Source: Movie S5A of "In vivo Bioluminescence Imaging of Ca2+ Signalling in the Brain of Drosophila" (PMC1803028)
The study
The authors express GFP-aequorin, a calcium reporter that emits light when it binds calcium and needs no excitation light, in chosen neurons of living Drosophila. The brain is exposed, loaded with coelenterazine and imaged with a photon-counting camera while drugs are perfused.

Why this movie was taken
It follows the mushroom body of one side after nicotine (100 µM in the paper). The reporter is driven by OK107-GAL4 in the mushroom body neurons, which have dorsal, posterior cell bodies and calyx, and anterior vertical (α, α') and medial (β, β', γ) lobes. Left: greyscale image, apparently the GFP reference showing anatomy. Right: bioluminescence in pseudocolour (2-10 photons/pixel). There are no printed labels. Each frame sums 60 s of light and is shifted by 10 s from the last, so neighbouring frames overlap; 108 frames cover roughly 18 min. Played 120 times faster. No clock or scale bar; the time of nicotine application in the movie is not stated.

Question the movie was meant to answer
After nicotine, where in the mushroom body does light emission change, and when?

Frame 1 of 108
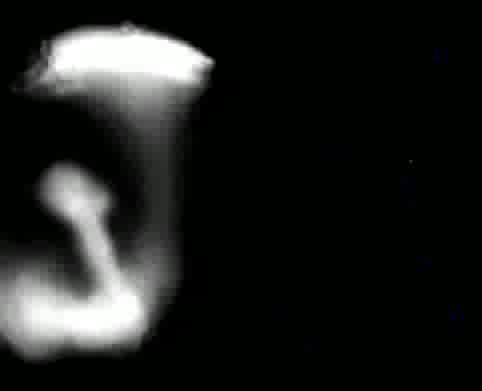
The system is one mushroom body, a centre for olfactory learning built from roughly two thousand Kenyon cells. The GFP reference shows their layout: cell bodies and calyx form the intense dorsal band, the axons bundle into the fainter peduncle, and at its anterior end they give rise to a vertical lobe with a swollen tip and to medial lobes running toward the midline.

From other work, projection neurons release acetylcholine onto Kenyon cell dendrites in the calyx, where nicotinic receptors depolarise the cells; spikes then open voltage-gated calcium channels along the axons and in the lobe terminals. Nicotine bypasses the odour input and activates these receptors directly, so the experiment asks whether calcium rises in the dendrites and cell bodies, the axonal lobes, or both, and in what order.

For now the Kenyon cells appear quiet. GFP shows that they carry the reporter throughout, yet the bioluminescence side holds only a few faint, scattered specks that trace neither calyx nor lobes, most likely background counts. Because aequorin emission rises steeply with calcium and the display starts at 2 photons per pixel, this fits low resting calcium but cannot exclude small or sparse activity. The frame does not show whether nicotine has arrived yet.

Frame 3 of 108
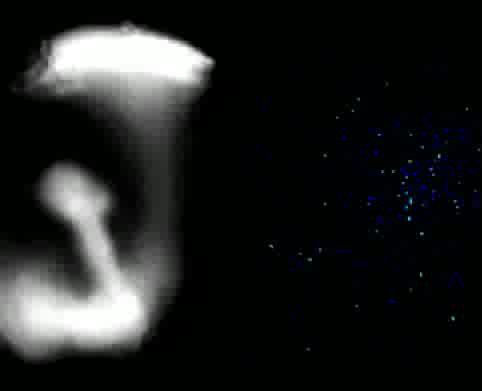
Kenyon cells may be starting to raise their calcium, although emission is still very weak. A few dozen low-count specks have appeared where there were almost none. Successive 60 s sums share most of their light, so the extra counts probably came in the newest quarter to third of the sum, suggesting a recent onset.

The light is not uniform, which argues against a simple rise in camera background. If the two panels share the same field, its densest part lies along and lateral to the peduncle, between calyx and lobes, with only sparse counts near the lobes and almost none over the dorsal band. Calcium may be entering peduncle axons through voltage-gated channels, as expected if nicotine has depolarised the cells. However, the patch spreads beyond the GFP outline, so scattered light from deeper calyx or cell bodies is also possible. Neither the source compartment nor the link to nicotine is settled yet.

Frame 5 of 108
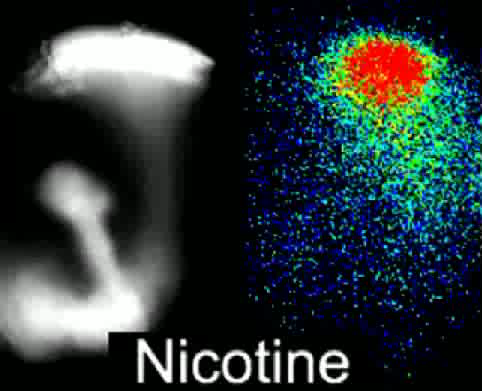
Nicotine has now probably driven a large calcium rise in the Kenyon cells, strongest in the calyx and cell-body region. A "Nicotine" caption has appeared, and emission there has gone from almost nothing to the top of the display scale. Successive sums overlap by most of their light, so nearly all of this came within the newest 15 to 20 s, and saturation hides the true peak.

The bright core covers the middle of the dorsal GFP band and reaches just below it. This fits nicotinic receptors on calycal dendrites admitting cations and depolarising the cells, with voltage-gated channels probably adding calcium, but dendrites and cell bodies cannot be separated here.

Weaker light extends along and lateral to the peduncle, so its axons may also be responding, though scatter could contribute. Sparse counts around the lobes do not trace their shape. The weak light of frame 3 lay where this lateral tongue now is, below the core. It may therefore have been the foot of the same response, and the movie does not settle whether calyx or peduncle began first.

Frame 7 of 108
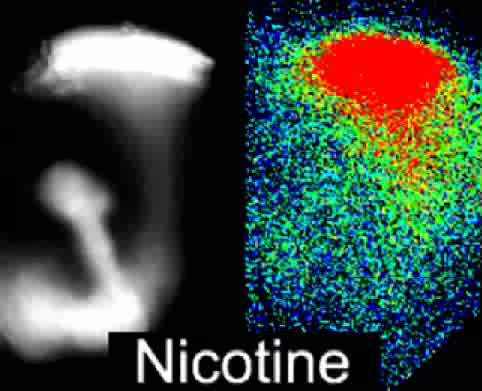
The calcium response to nicotine is still growing in the Kenyon cells. Emission now tops the scale across most of the dorsal cell-body band and below it into the calyx region, leaving mainly the band's medial end weaker. Nicotine diffusing deeper probably recruits more cells while those already depolarised keep admitting calcium. Because each image sums 60 s, some of this growth is accumulation of a continuing response rather than a higher peak.

A strong tongue of light now runs from the calyx along the upper peduncle and fades toward the lobes. This strengthens the case that calcium rises in the axons, probably as depolarisation opens voltage-gated channels there, though glow from the calyx contributes.

Low counts have also risen across the whole field, including tissue without visible reporter, so most of that is probably scattered light. The medial and vertical lobes are rich in reporter yet do not stand out in shape, so any response there is weak or masked so far.

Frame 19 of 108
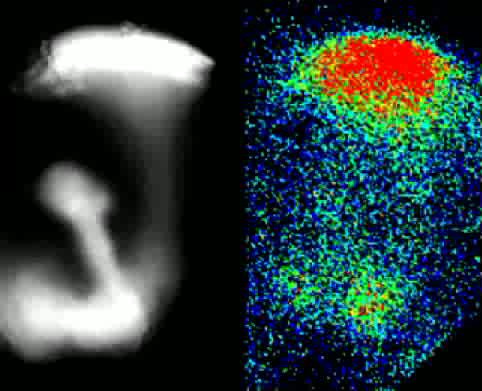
The Kenyon cells' main calcium response has peaked and is declining, while a separate response emerges in their axonal lobes. Emission from the cell-body and calyx region grew until about frame 11, then shrank to a core in the middle and lateral part of the dorsal band. The current sum no longer includes the initial burst, so this core shows that calcium stays raised there. Receptor desensitisation, calcium clearance and consumption of aequorin could all contribute to the decline.

The peduncle tongue and field-wide glow faded with the calyx, as scatter would, yet the tongue stayed brighter than tissue just medial to it throughout, so peduncle axons probably responded too. A focus at the lobe junction, visible from about frame 13, stayed nearly constant while reporter-free tissue lost about three-quarters of its light, and a weaker patch lies over the medial lobes. This argues for a local calcium source in axons or terminals, either entry through voltage-gated channels or release from internal stores. Masking by the earlier glow makes its true onset, and any lag behind the calyx, uncertain. The vertical lobe tip still does not stand out.

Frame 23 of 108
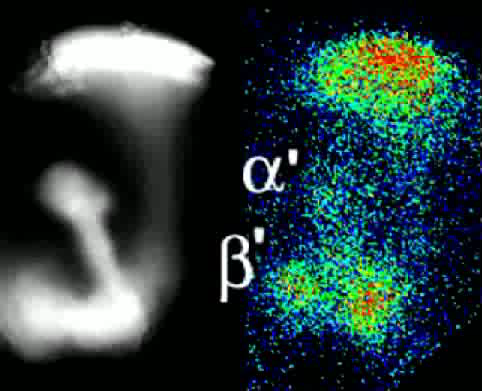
Calcium is now rising in the Kenyon cells' axonal lobes while the calyx and cell-body response falls. Over 30 to 40 s the dorsal core loses most of its saturated counts but still emits strongly in its middle and lateral part. The lobe-junction focus instead brightens slightly, and a medial-lobe patch becomes distinct beside it. Scattered calyx light is fading, so this gain supports a local calcium source and a lobe response that peaks later than the calyx.

The lag is informative. In the companion movie of potassium depolarisation, calyx and lobes brighten together, so opening voltage-gated channels alone need not delay the lobes. In the companion movie with thapsigargin, which empties the endoplasmic reticulum store, the calyx still responds but later lobe light stays close to background. Store release in the axons, directly or by sustaining entry, therefore probably contributes here, although this movie cannot show it.

The vertical lobe now contributes too: a weak band extends dorsally from near the junction, visible partly because the surrounding glow has dropped. The captions assign these signals to α' and β'. OK107 labels most Kenyon cells (PMC4596083), so light alone cannot exclude neighbouring lobes, but the emission does not fill the GFP outline. Kenyon cell classes differ slightly in electrical properties (PMC12487611), which may favour one here.

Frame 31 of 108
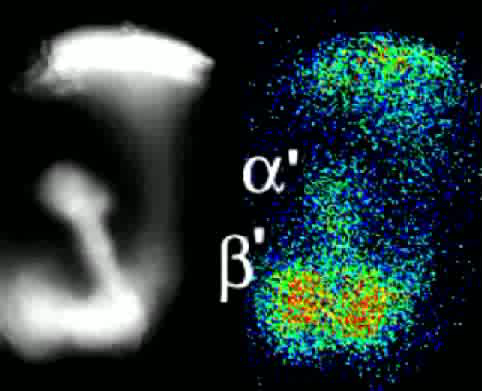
The Kenyon cells' calcium response has now shifted from calyx and cell bodies to the axonal lobes. The two sums no longer overlap, so this is a real reversal: the dorsal core thins to moderate emission, while the medial lobe nearly doubles until it matches the junction focus.

The junction led and the medial patch caught up over about a minute, so the calcium rise probably recruited more distal axon segments or more cells. Spikes would cross the lobes in milliseconds, so this slow spread suggests gradual build-up, perhaps from store release spreading within axons, sustained depolarisation, nicotine reaching the lobes, or local synaptic drive. The vertical-lobe column was strongest midway through the interval, around frames 25 to 28, and is already weakening. It still reads as a column along the shaft, fading toward the tip, because the surrounding glow fell faster. The vertical branch thus peaks before the medial one. The peduncle stays faint, arguing against uniform axonal calcium.

The two lower patches have widened and nearly merged, so neighbouring β or γ axons could contribute alongside the captioned β'. Aequorin consumption may deepen the dorsal decline, but cannot explain the lobes' gain.

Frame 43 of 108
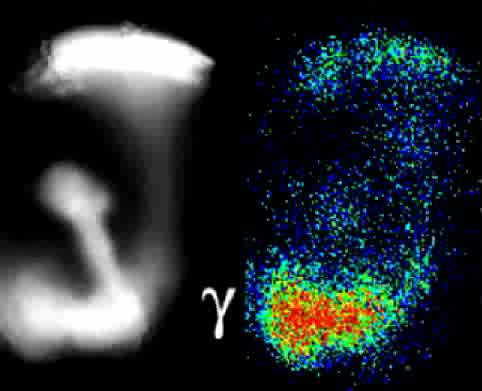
The lobe response is passing from α'/β' axons to a different set, probably the γ neurons the caption now names. Over one and a half to two minutes the vertical-lobe column fades to sparse counts, while light fills the gap between the medial and junction foci and forms one saturated band centred on the medial lobe. The junction itself dims by about a fifth and the upper part of the medial patch also dims as the band below it fills in, so this is a shift in position as well as a gain. Adult γ axons have no vertical branch (PMC4273437), so a medial rise without a vertical one fits them. β axons alone would be less likely, because their sister α branches should also respond.

The bridge between the foci brightens mainly in the second half of the interval, so γ calcium apparently builds slowly, perhaps through store release, longer depolarisation, or input from other lobe neurons.

The calyx and cell-body response thins to a weak arc. With that glow reduced, faint counts trace the peduncle, consistent with modest axonal calcium there.

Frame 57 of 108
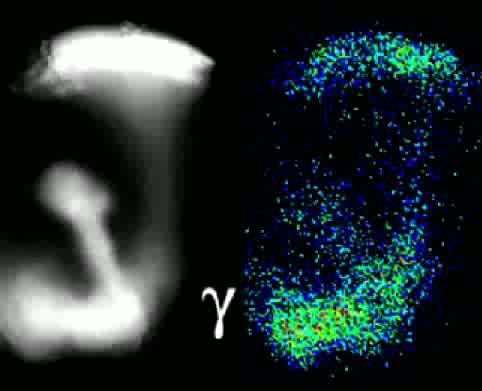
The γ lobe response has peaked and is subsiding, while calcium rises farther back along the axons, toward the peduncle. The medial band holds its highest counts for roughly the first half minute, then falls over the next minute or so to moderate emission with only scattered high counts. Meanwhile, the weak strip lateral to it gains by more than half up to about frame 51 and broadens into a continuous band curving from the lobe into the lower peduncle. Scatter from the fading lobe could not produce this gain, so calcium is probably rising locally in these axons. The position fits the γ heel, where the peduncle enters the lobes, although other Kenyon cell axons also pass through here.

Calcium clearance, channel inactivation, receptor desensitisation and aequorin consumption could all dim the lobe; only the last would not mean falling calcium. The upper peduncle has also dimmed, so the response does not run evenly back to the calyx.

The dorsal arc no longer fades: it brightens again by roughly a fifth, most clearly laterally, while the region beneath it keeps darkening. Some cell bodies are therefore probably taking up or releasing calcium a second time, with little calyx involvement. The vertical lobe remains sparse, with a slight gain near its base.

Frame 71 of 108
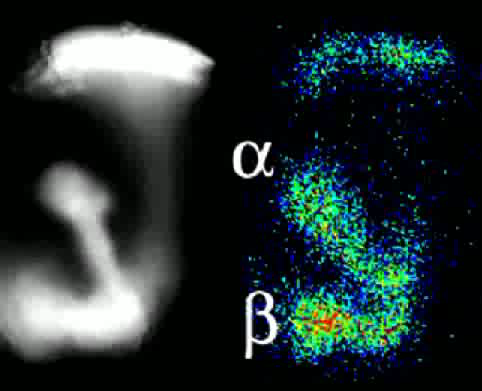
A third set of Kenyon cells, probably the α/β neurons now captioned, raises axonal calcium as the γ response wanes. Over roughly two minutes sparse vertical-lobe counts become a continuous column from the lobe junction to the swollen tip, while the medial lobe brightens again in a narrower core as its upper edge and medial tip go dim. Because each α/β axon sends sister branches into both lobes (PMC4273437), this paired gain fits them better than γ cells. A renewed α'/β' response remains possible, but the earlier column was weaker and faded toward the tip.

The lower shaft leads and the tip follows by only about 15 to 20 s. The tip then gains steadily, about fivefold, through the whole interval, too slowly for spike conduction. Calcium is probably building locally in the terminals, through store release or voltage-gated channels, since the upper peduncle stays nearly dark and the dorsal arc thins slightly, mostly laterally. The lateral band I assigned to the γ heel may have included early α/β activity near the branch point.

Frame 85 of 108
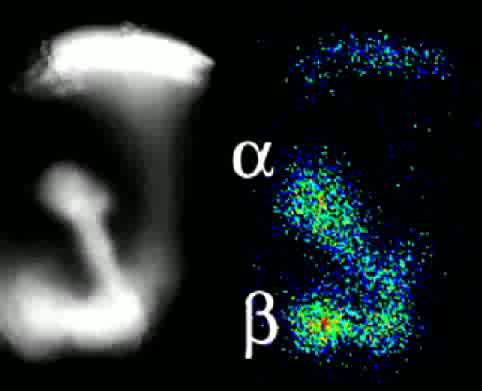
The α/β response holds near its plateau for about 90 s, then begins to subside, and axonal calcium appears to fall first around the branch point. Over the last 50 s the junction and lower vertical shaft thin to weak emission, while the upper vertical lobe keeps moderate light and the medial lobe retains a shrinking high-count core. The junction was also among the first sites to gain, so the response may be running its course there earlier.

GFP shows plentiful reporter at the junction, so reporter density alone does not explain the remaining pattern. Distal terminals may sustain calcium longer through dense voltage-gated channels or slower clearance, though local aequorin depletion near the branch point could look the same.

The dorsal arc fades gradually throughout, losing its lateral emphasis, so cell-body calcium is probably nearing rest. With the upper peduncle still nearly dark, the persistent lobe signal seems locally maintained rather than spreading from the calyx.

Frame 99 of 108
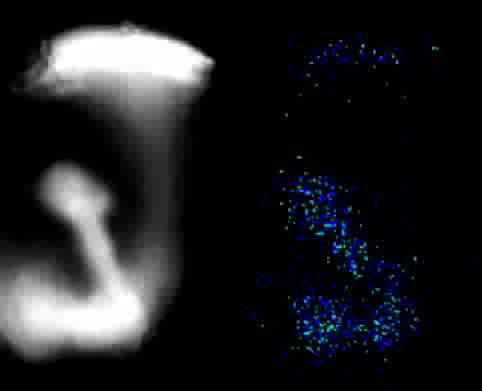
The α/β axons are now ending their calcium response in both branches, and no new set of Kenyon cells takes over. The medial lobe loses its high-count core within about 30 s, then it and the vertical lobe thin to sparse counts, with a marked drop at the end. The light fades in place rather than shifting along the axons, as expected if entry or store release stops while pumps and exchangers clear calcium locally. Receptor desensitisation, channel inactivation, refilling of stores or nicotine washout could end it. The display hides counts below 2 photons, so the last steps look steeper than the calcium change need be.

The two terminal regions keep their lead over the upper branch point to the end: at frame 97 the vertical tip and medial core still hold roughly a third of their highest emission, the upper junction only about a seventh. Terminals therefore seem to sustain calcium longer, or reporter nearer the branch point is more depleted. The dorsal arc also shrinks to scattered counts. Sites with very different light histories fading together favours general calcium recovery, but only a test of remaining aequorin could exclude consumption as a contributor.

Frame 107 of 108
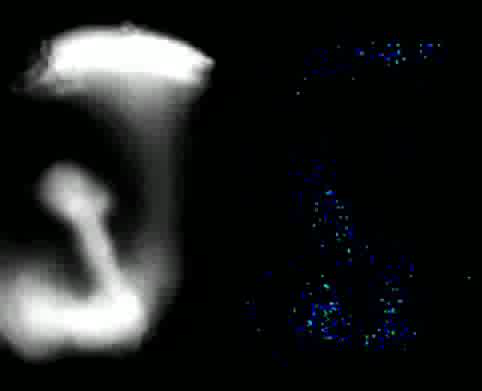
The Kenyon cells are nearing the end of their nicotine response, with calcium falling in every compartment that was active and no new lobe joining. Over 80 s the vertical lobe thins to isolated counts, its swollen tip dimming most, while sparse clusters remain over the medial lobe and junction. The decline is gradual and stays in place, fitting pumps and exchangers outpacing a weakening calcium entry. The medial lobe's slightly longer hold qualifies my view that both branches end together, though counts are now too few to infer different clearance.

Unlike the scattered specks before nicotine, the remaining counts still outline the lobes, so some axons probably keep calcium slightly above rest. The dorsal arc persists as a few mostly lateral counts, and the upper peduncle stays dark.

Across the movie, calyx and cell bodies respond first, then the lobes in successive patterns over minutes. This suggests that Kenyon cell classes and compartments control calcium differently, although drug access and remaining aequorin could also shape that order.

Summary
Kenyon cells carry nicotinic receptors for the acetylcholine released by projection neurons in the calyx. Nicotine activates these receptors directly, and depolarisation can then open voltage-gated calcium channels. At first (frame 1) aequorin gave only scattered counts. With the nicotine caption (frame 5) calcium rose strongly in calyx and cell bodies; that signal grew until about frame 11, then fell. Lobe emission was distinguishable at the junction from about frame 13. A vertical plus medial pattern, captioned α′/β′, followed, its vertical part peaking near frames 25 to 28. By frame 43 it had become a saturated medial band without a strong vertical branch, captioned γ, which subsided by frame 57 as light grew near the lower peduncle and the dorsal arc brightened slightly again. Paired vertical and medial emission, captioned α/β, was clear by frame 71, declined from about frame 80 and was nearly gone by frame 107. Images repeat in pairs, giving 54 distinct ones. Their photon overlap suggests 15 to 20 s per distinct image if each sums 60 s, so the movie lasts about 13 to 18 min and intervals are uncertain by a quarter. The slow lobe sequence probably involves store release as well as calcium entry, with clearance, desensitisation, washout and aequorin consumption as possible contributors to each decline.

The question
Partly answered. Calyx and cell bodies dominate first (frames 5 to 11), and the lobes follow in three patterns: vertical plus medial (23 to 31), mainly medial (43 to 57), then vertical plus medial again (71 to 85). Frames 99 to 107 show the decline. The overall order is clear, and a companion movie with a printed clock shows the same lobe order in another preparation. Less clear are the exact lobe onset, because early calyx glow covers the lobes (frame 7); whether the peduncle began before the calyx (frame 3); the split between dendrites and cell bodies; and the drug's arrival, known only from the caption. Lobe identity rests on captions and position, because OK107 labels most Kenyon cells. Without a vehicle or receptor-blocker control, the movie alone does not prove nicotine is the cause.

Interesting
The lobe delay is unlikely to be a matter of depolarisation alone: in the companion potassium movie calyx and lobes brighten together, and with thapsigargin nicotine still excites the calyx but later lobe light stays near background. Store release in axons is therefore a good candidate. Fairly sure; this movie does not report stores. Test by knocking down ryanodine or IP3 receptors in each Kenyon cell class.

The two vertical-lobe responses seem to follow different tracks: frame 31 shows a weak column slightly lateral to the tip, frame 71 a stronger one reaching the swollen tip. This could mean separate α′ and α axons. Moderately sure; test with class-specific drivers.

The upper peduncle stays nearly dark while the lobes are bright (frame 71), although the axons pass through it. The calcium source may be concentrated in lobe terminals. Fairly sure of the pattern, less of the cause, because reporter is also fainter there. Normalise to total aequorin by detergent discharge, and apply nicotine locally to calyx or lobes with and without tetrodotoxin.

A dorsal arc outlasts the calyx response by many minutes and brightens again by about a fifth between frames 45 and 61, with little light beneath it. Later work with nicotine separates a calyx component from a cell-body component (PMC4596083), which this resembles on a slower scale. Some cell bodies may clear calcium slowly or release it again from stores. Tentative, because reporter is densest there. Test with a ratiometric indicator in single cells, with store release or store refilling blocked.

